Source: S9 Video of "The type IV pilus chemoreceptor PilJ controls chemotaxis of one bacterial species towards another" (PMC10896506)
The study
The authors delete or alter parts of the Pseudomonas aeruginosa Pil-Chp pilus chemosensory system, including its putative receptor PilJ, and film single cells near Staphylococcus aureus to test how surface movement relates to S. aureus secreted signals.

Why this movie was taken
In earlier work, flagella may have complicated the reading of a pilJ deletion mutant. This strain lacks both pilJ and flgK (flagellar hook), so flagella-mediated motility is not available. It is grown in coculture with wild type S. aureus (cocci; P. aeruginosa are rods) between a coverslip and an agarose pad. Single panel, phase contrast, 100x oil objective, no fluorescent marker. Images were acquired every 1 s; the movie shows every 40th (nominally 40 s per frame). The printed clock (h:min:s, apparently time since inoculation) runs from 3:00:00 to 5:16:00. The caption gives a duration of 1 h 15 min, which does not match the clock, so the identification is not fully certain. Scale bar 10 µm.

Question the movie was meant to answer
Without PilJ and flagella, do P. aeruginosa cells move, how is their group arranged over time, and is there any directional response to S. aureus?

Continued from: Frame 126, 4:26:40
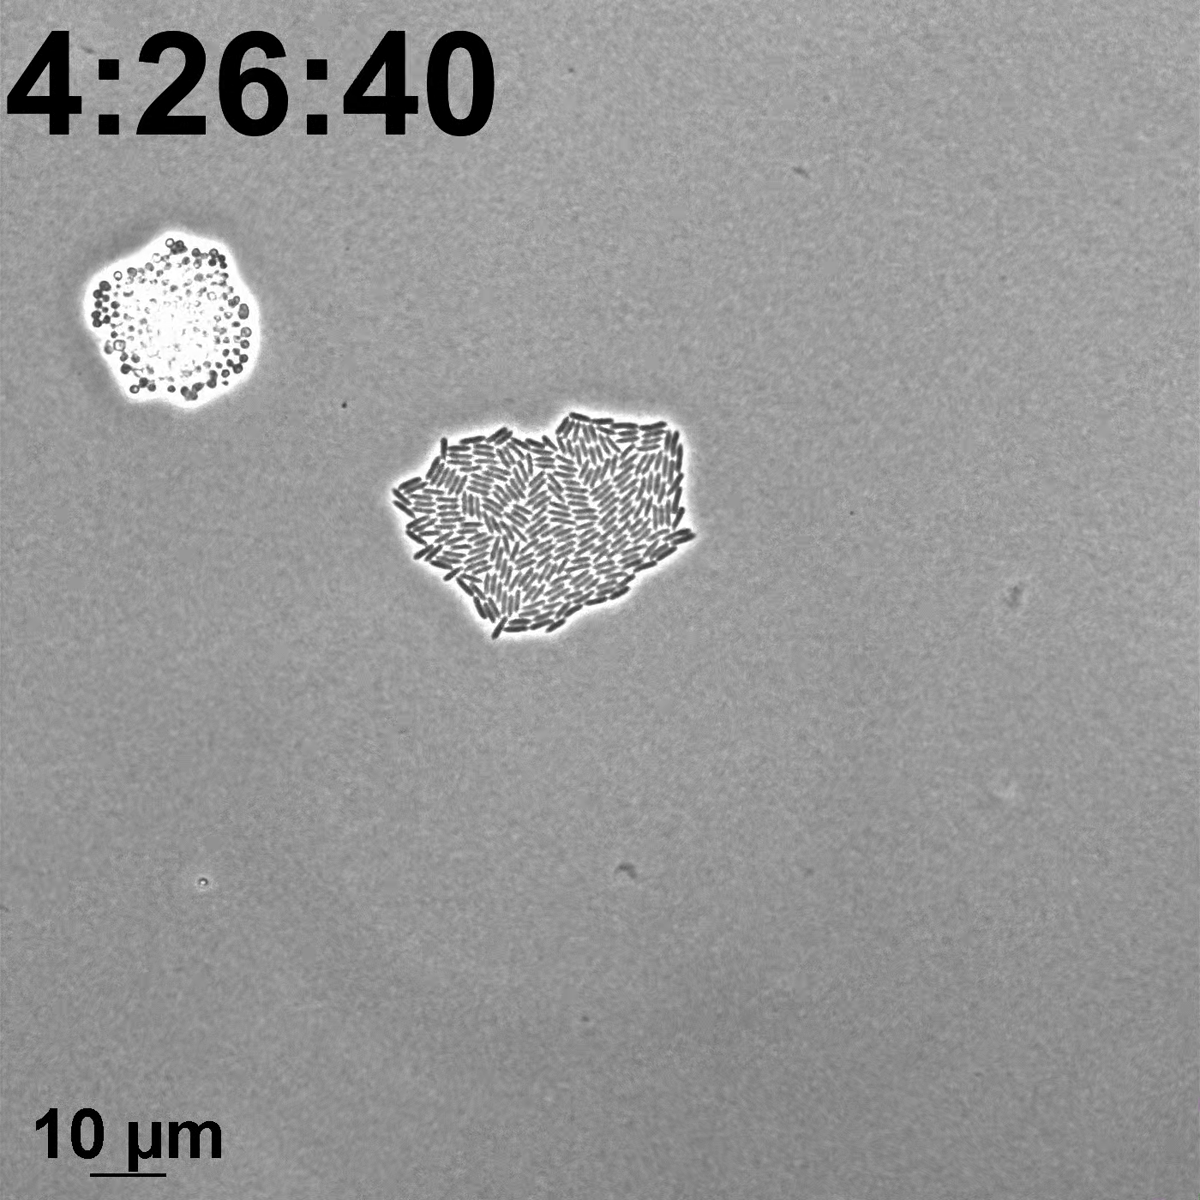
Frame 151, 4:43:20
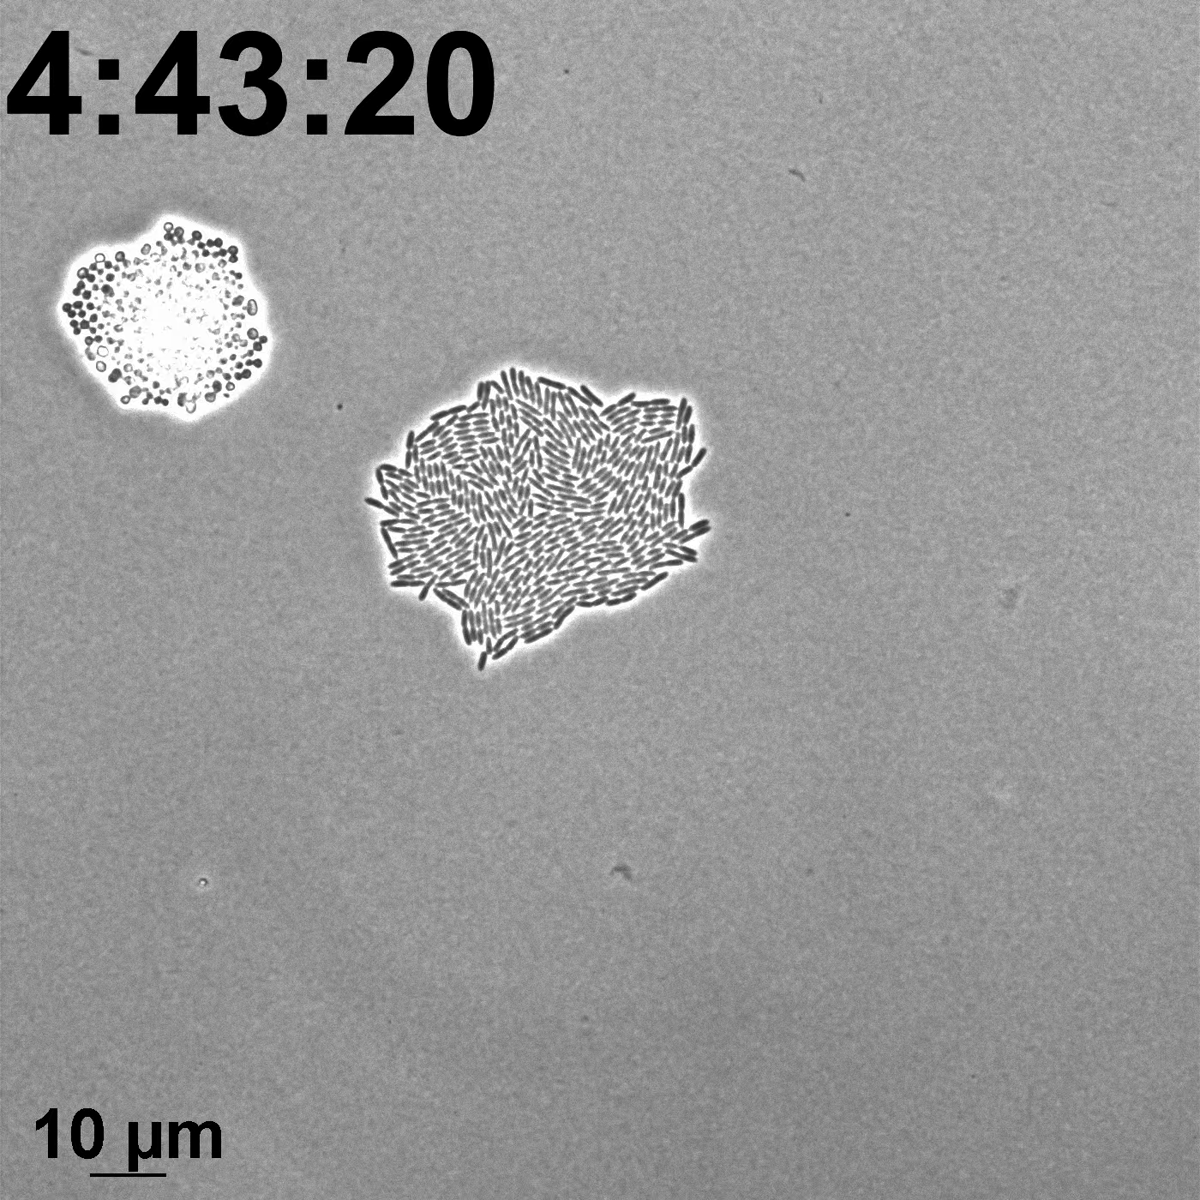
The *P. aeruginosa* microcolony keeps growing, and its largest advance fills the hollow above the old wedge, leaving a rounder group with a broader front. On the upper side, rods turn end-on to the edge and close the notch by about 4:32. Between 4:38 and 4:40:40, this row of side-by-side rods then bulges outward about 2.5 µm before slowing. Growth pressure suddenly relieved by sliding or buckling would explain such a coordinated burst; pilus pulls cannot be excluded.

Over the whole interval the upper side moves out by up to about 8 µm, mostly off the line to *S. aureus*. The edge directly facing the cocci and the flank below the wedge each gain only about 4 µm, and the far flank about 3 µm. This further weakens the case for attraction: expansion follows local rod alignment and the shape of the edge. Several rods now jut from different sides, including away from the cocci, but all remain attached.

The *S. aureus* cluster reaches about 27 µm, and the gap falls to about 18 µm.

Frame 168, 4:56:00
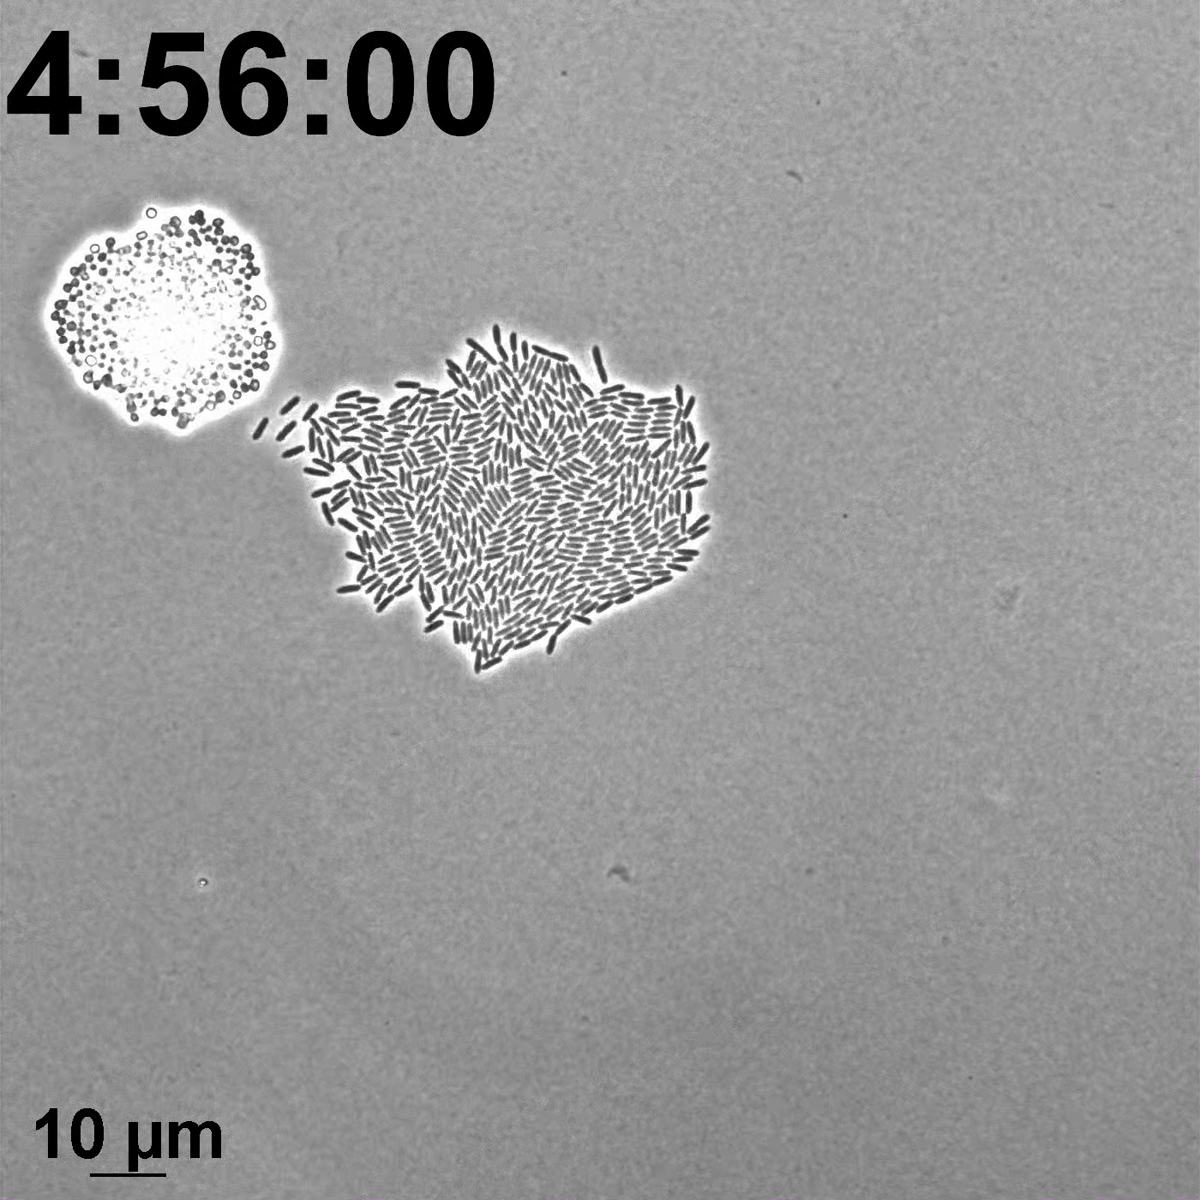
The *P. aeruginosa* group begins to loosen, starting on the side facing *S. aureus*, and sheds its first cells there. From about 4:44 rods near this front change neighbours faster and faster, and by about 4:49 the local pattern is almost wholly rearranged within 40 s, while the far flank still keeps its pattern and barely shifts. Between 4:48 and 4:52:40 the leading edge gains about 5 µm toward the cluster, then accelerates, and between 4:54 and 4:56 about four rods separate into the gap.

Growth alone opens no spaces between cells, so something has weakened the rods' hold on each other or on the surface. Residual pilus activity without PilJ is one candidate. Another is passive: *S. aureus* surfactants, or liquid under pad lifted by the thick cluster, could reach the nearest rods first and let the crowded group spread. Because loosening begins nearest the cocci, the bias toward *S. aureus* need not mean that cells sense and steer; it does show that the change is local.

One rod also splays from the upper edge. The cocci reach about 30 µm; the foremost rods are within about 4 µm.

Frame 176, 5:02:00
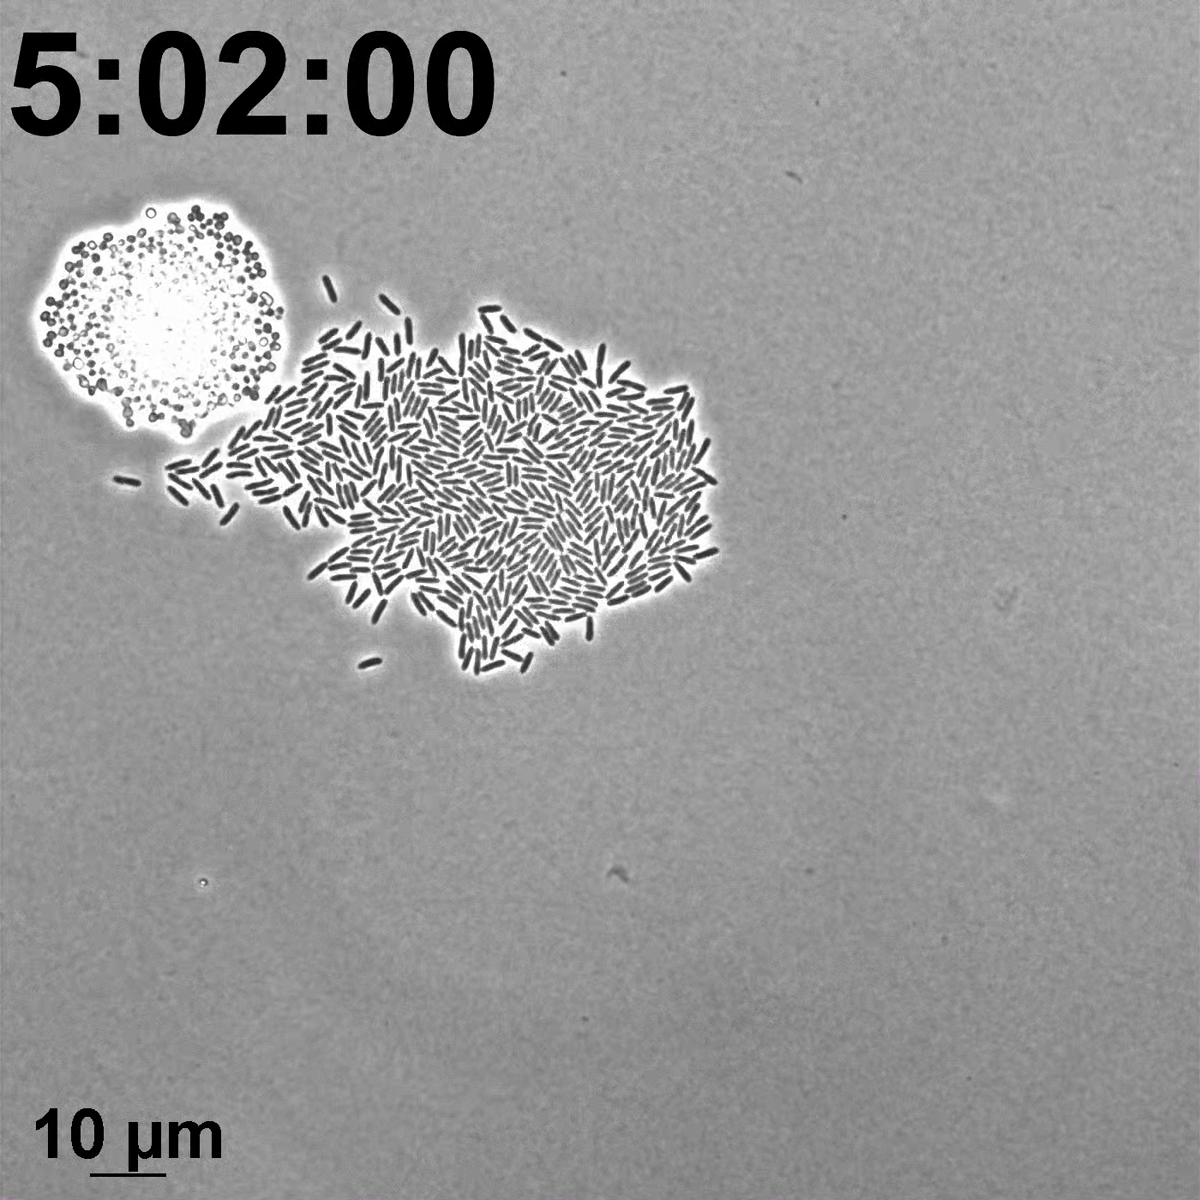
The *P. aeruginosa* group now flows toward the *S. aureus* cluster and around it, and the loosening spreads back through the group. By about 5:01 even rods near the far flank exchange neighbours within a frame or so, minutes after those at the front, although that flank's outline shifts only about 1 µm. Rods reach the cocci by about 4:59. A tongue then slides past the cluster's lower edge, its tip gaining roughly 13 µm in six minutes, too fast for elongation. A change moving from the *S. aureus* side inward suggests a spreading surfactant or liquid film that frees the rods; weak pilus activity could add to it.

Most cells still travel as a loose, connected group. One rod leaves the lower flank from about 4:57, moves roughly 8 µm, not toward the cocci, and then stalls. It moves mostly along its own length, as pilus pulling would give, though a freed rod also slides most easily lengthwise. After 5:00, others separate beside the cluster's upper side. Single cells do not clearly steer toward *S. aureus*.

The rods skirt the cocci rather than entering, and the cluster remains intact.

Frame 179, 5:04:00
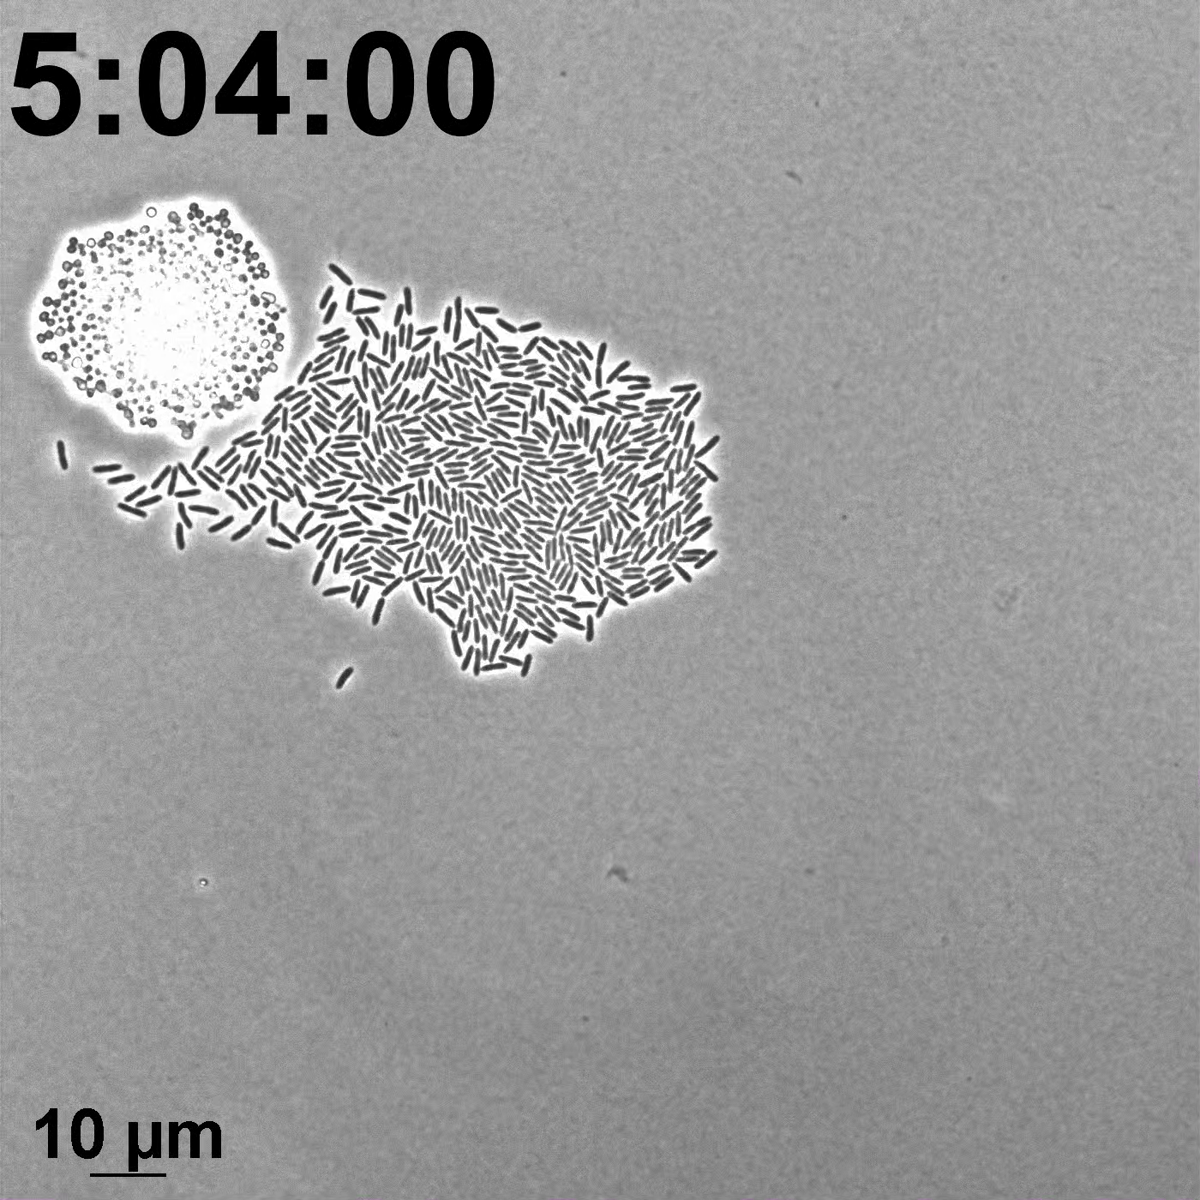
The *P. aeruginosa* are now encircling the *S. aureus* cluster, spreading along its perimeter rather than into it. The lower tongue gains about 8 µm in two minutes, faster than in the previous interval, while the far flank stays put. Its lone leading rod covers roughly 9 µm at a nearly constant distance from the cocci, then swings almost a right angle in the last 40 s. A pilus-pulled rod can pivot, but a rod floating loosely in liquid would turn just as readily.

On the other side, the group catches up with the two scouts and forms a second, loosely packed arm. Interior gaps a few micrometres wide open and close within a minute or two, so the loosening is not confined to the front. The rod below the group had only paused: it moves about 4 µm, again mostly along its length, without getting closer to the cocci, then stops once more. This stop-and-go is the best hint so far of self-propulsion.

Staying near the cluster could reflect a response to secreted factors. A surfactant or liquid film, or pad lifted by the thick cluster, could also guide the rods.

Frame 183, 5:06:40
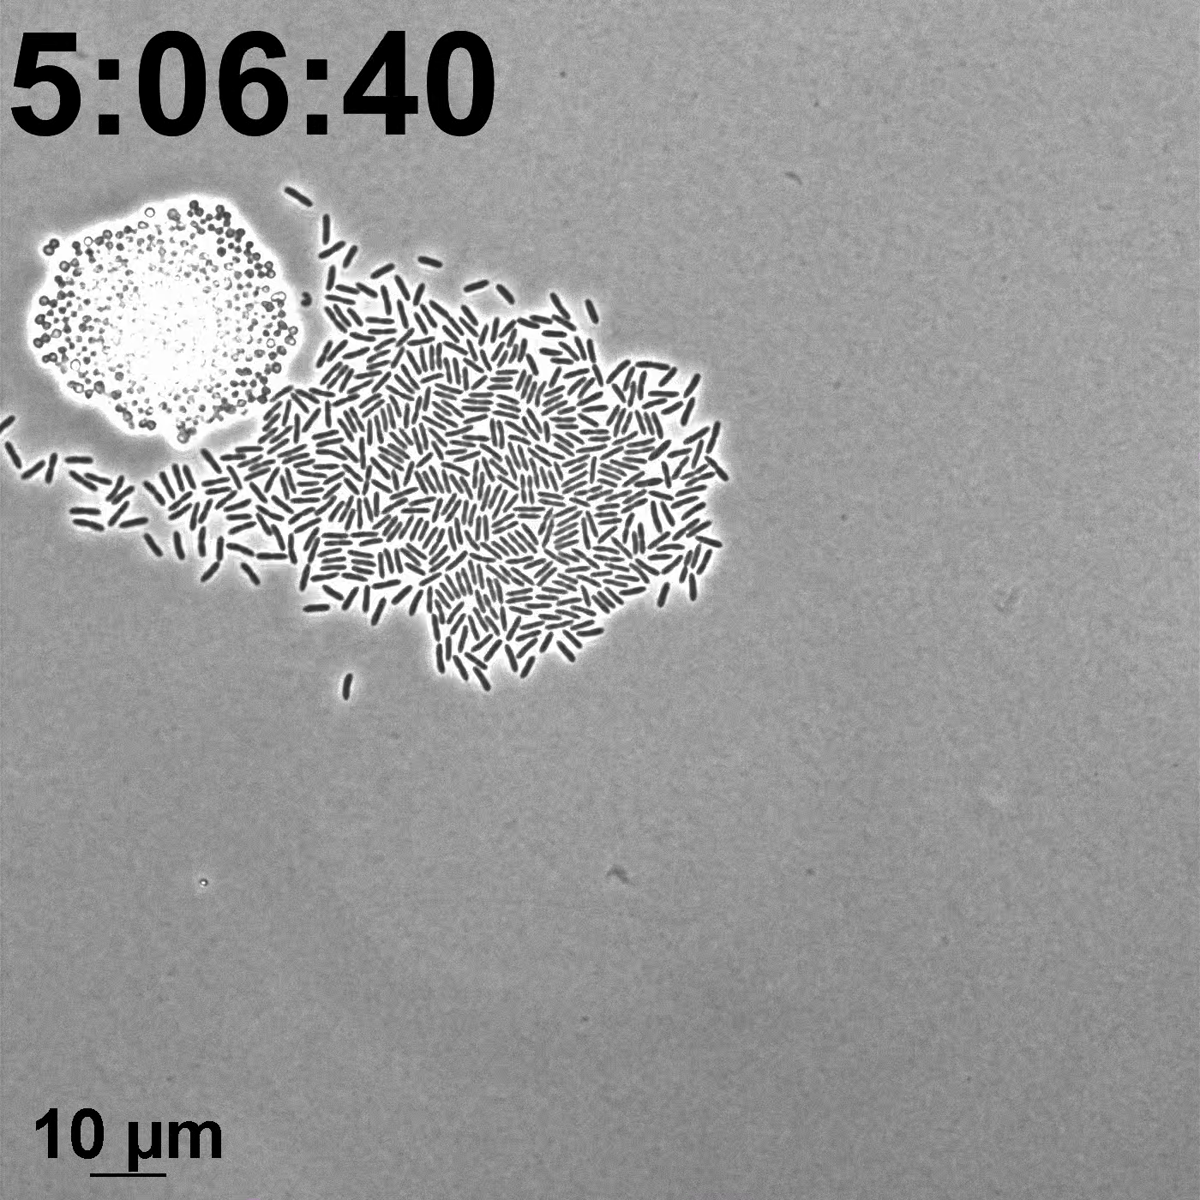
The *P. aeruginosa* are now dispersing on several sides as well as continuing around the *S. aureus* cluster. The upper arm extends about 11 µm in under three minutes, and its lead rod separates and bends its course around the cocci, moving partly sideways as it goes. The lower tongue advances a similar distance before rods reach the field edge, so its full extent is unknown. Meanwhile, about five rods come away along the upper flank by 5:06, several micrometres from the group and not toward *S. aureus*. Such undirected scatter fits rods losing their hold and spreading from a crowd; weak pilus pulling is not excluded, and steering is unproven. The far flank shifts only about 1 µm, and the isolated lower rod mostly turns in place.

The cluster is no longer wholly intact: by 5:06 a few cocci sit just outside it near the upper arm, and a small clump protrudes on the opposite side. Pili could pull cocci loose, but no rods are visible beside that clump, so collapse or squeezing of the thick pile, or liquid moving around it, is also plausible.

